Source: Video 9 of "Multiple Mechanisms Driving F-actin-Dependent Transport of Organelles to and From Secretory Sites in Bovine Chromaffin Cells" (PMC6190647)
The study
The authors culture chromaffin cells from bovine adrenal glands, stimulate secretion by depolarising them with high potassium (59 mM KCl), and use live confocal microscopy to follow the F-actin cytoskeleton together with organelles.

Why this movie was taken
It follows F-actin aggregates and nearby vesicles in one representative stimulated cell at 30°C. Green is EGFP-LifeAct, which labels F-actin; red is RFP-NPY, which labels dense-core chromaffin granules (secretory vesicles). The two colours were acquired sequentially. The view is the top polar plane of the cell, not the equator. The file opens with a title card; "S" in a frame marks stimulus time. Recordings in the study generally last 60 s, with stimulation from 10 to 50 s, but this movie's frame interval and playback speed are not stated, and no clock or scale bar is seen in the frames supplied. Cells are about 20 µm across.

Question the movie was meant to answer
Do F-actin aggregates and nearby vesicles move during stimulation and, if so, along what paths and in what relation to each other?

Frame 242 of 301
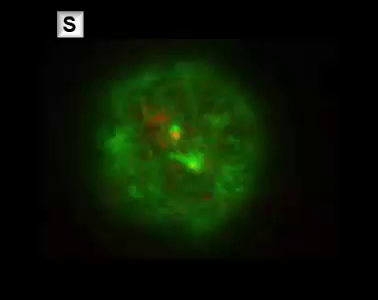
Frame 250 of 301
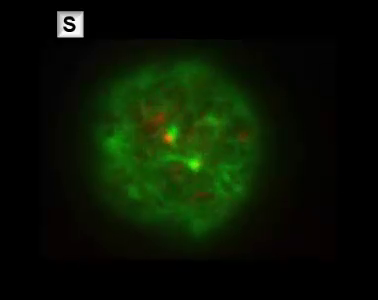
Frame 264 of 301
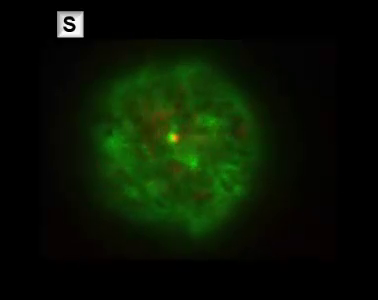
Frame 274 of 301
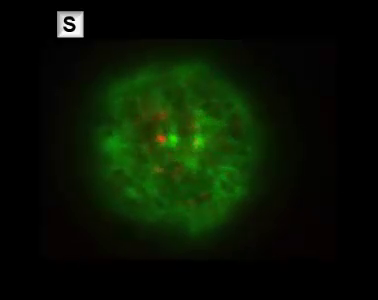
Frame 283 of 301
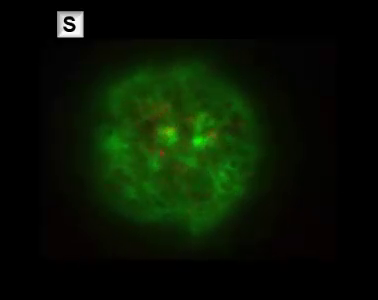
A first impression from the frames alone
Granule signal vanishes from a comet head before the actin head disperses. At 242-243 the dense LifeAct head contains NPY and a thin tail trails from it. NPY slides forward and is lost by about 253 (notes), while the head is still compact at 259. The head is wedge-like at 264 and diffuse by 274-276. Labelled NPY can disappear suddenly on fusion (established), so actin might persist around a released granule and then disassemble once its cargo is gone (inference). A granule leaving the plane would also remove NPY, but the retained head argues against defocus of the whole assembly.

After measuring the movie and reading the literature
Granule signal leaves comet head before actin fades
In one event in one adrenal cell, the red granule marker disappears from a bright actin clump while the clump is at its brightest, and the clump then fades slowly; the movie cannot show whether the granule released its contents or simply slipped out of the focal plane.

No z-stack or fusion marker exists here, so the cause of the event cannot be tested; what follows separates what is seen from what is inferred.

Seen, in one event of one cell: in the lower, tailed F-actin aggregate the NPY granule sits inside the dense LifeAct head, perhaps slides by up to 0.2 um, dims, and is gone by frame 253-254. The head does not move and is at its brightest just then. It fades slowly afterwards: NPY is half lost at frame 250.7, LifeAct at 266.8. The tail thins earlier than the head. Neighbouring actin and the upper granule do not change in step, and red is not clipped under the bright green, so defocus, bleaching and display faults do not explain it. Smoothing of the movie blurs the onset but not a 16-frame gap.

Untested: release of the granule contents. There is no puff or membrane signal. The retained head excludes movement of the whole assembly, but a granule can leave its actin. Video_8 shows that in the one other comet available: the granule slides off, reaches the cortex still bright, and fades there, with its actin left behind. Seen from the pole, such a departure could look like the present event.

Two results count the other way. The final NPY drop is quick, and the actin head rises as NPY falls, as happens at some verified chromaffin fusions (15 of 37 in PMC5013665), though here the rise begins first.

The four granule-actin pairs in movie 9 give no common rule. In two (this one and the right-hand pair) actin halves after NPY, by about 16 and 4 frames. In the upper pair actin falls from 113 to 64 while its displaced granule remains bright. In the lower-left pair actin is still high when NPY has gone. So loss of cargo is not required for actin fading.

The paper partly reports the pattern: Fig 8B plots NPY falling while LifeAct stays high for another comet, attributed to the granule being propelled away. It does not discuss the lower aggregate. Fig 8D, captioned "before stimulation", best matches frames 266-267, marked as stimulated (spots read by eye), so stimulus timing is uncertain.

I judge departure from the plane likelier (about 55%) than fusion (about 30%). What remains new is small: slow dispersal of one actin head after its granule signal is lost.

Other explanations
1. Fusion and NPY release inside a persisting actin clump, with later disassembly (the first reader's view), about 30%. For: quick final drop, no lateral escape, head LifeAct at its maximum as NPY goes, top pole, stimulated by the S mark; and in the right-hand pair NPY halves (about 285) shortly before actin (about 289). Against: no fusion marker or puff; dimming before the drop; in the right-hand pair actin was already declining from its peak at 279 while NPY was present; the upper pair's actin fades while NPY persists; the lower-left pair's actin stays at 59-64 through NPY loss to frame 300; lags differ (about 16, about 4, negative, not reached).
2. Whole assembly or focal plane shifts, under 5%. Against: head at peak as NPY goes; neighbours unchanged.
3. RFP bleaching, under 3%. Against: the brighter upper granule is stable through the same frames.
4. Compression, smoothing or red clipping hides NPY, under 5%. Against: no clipped pixels, and red in the head equals surround for more than 10 frames. Smoothing does blur the exact onset.
5. Granule and actin clump overlap by chance in projection, about 5%. Against: NPY sits inside the tailed head for 9 frames (242-250).

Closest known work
Nearest, opened: PMC6190647 (the source). Same preparation; Fig 8B and Movie 8 show NPY leaving while comet actin stays. Left as new: only the slow dispersal of the actin head after NPY loss, in one event of a comet the authors do not discuss.
PMC5013665 (opened, passages): bovine chromaffin cells, Lifeact with single fusion events. In 41% (15 of 37) of shrinking fusion profiles Lifeact rose, 1.9 +/- 0.4 s after shrink onset; 59% showed no rise. Same: actin may rise as a granule merges. Differs: verified fusion at the cell bottom, no comet, actin arrives afterwards; later disassembly not in the passages read.
PMC3388092 (opened, passages): Lifeact-EGFP coats zymogen granules a few seconds after fusion in pancreatic acinar cells. Differs: other cell type, actin recruited after fusion.
Not opened (search openings only): PMC4359923, PMC4686765, PMC6166140, on actin coats or rings around fused lamellar bodies, salivary vesicles and Weibel-Palade bodies.

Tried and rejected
Global defocus, bleaching, drift and red clipping as causes. Lateral escape: no new red spot beyond a faint pre-existing patch. A general rule of cargo loss then actin loss: four pairs tracked, order and lag inconsistent. My first upper-granule track was clipped at its search edge and was redone. Frames to seconds: movie 9's interval is not stated, so lags stay in frames. Not done: spot-width test during dimming, and anything needing z or a fusion marker.

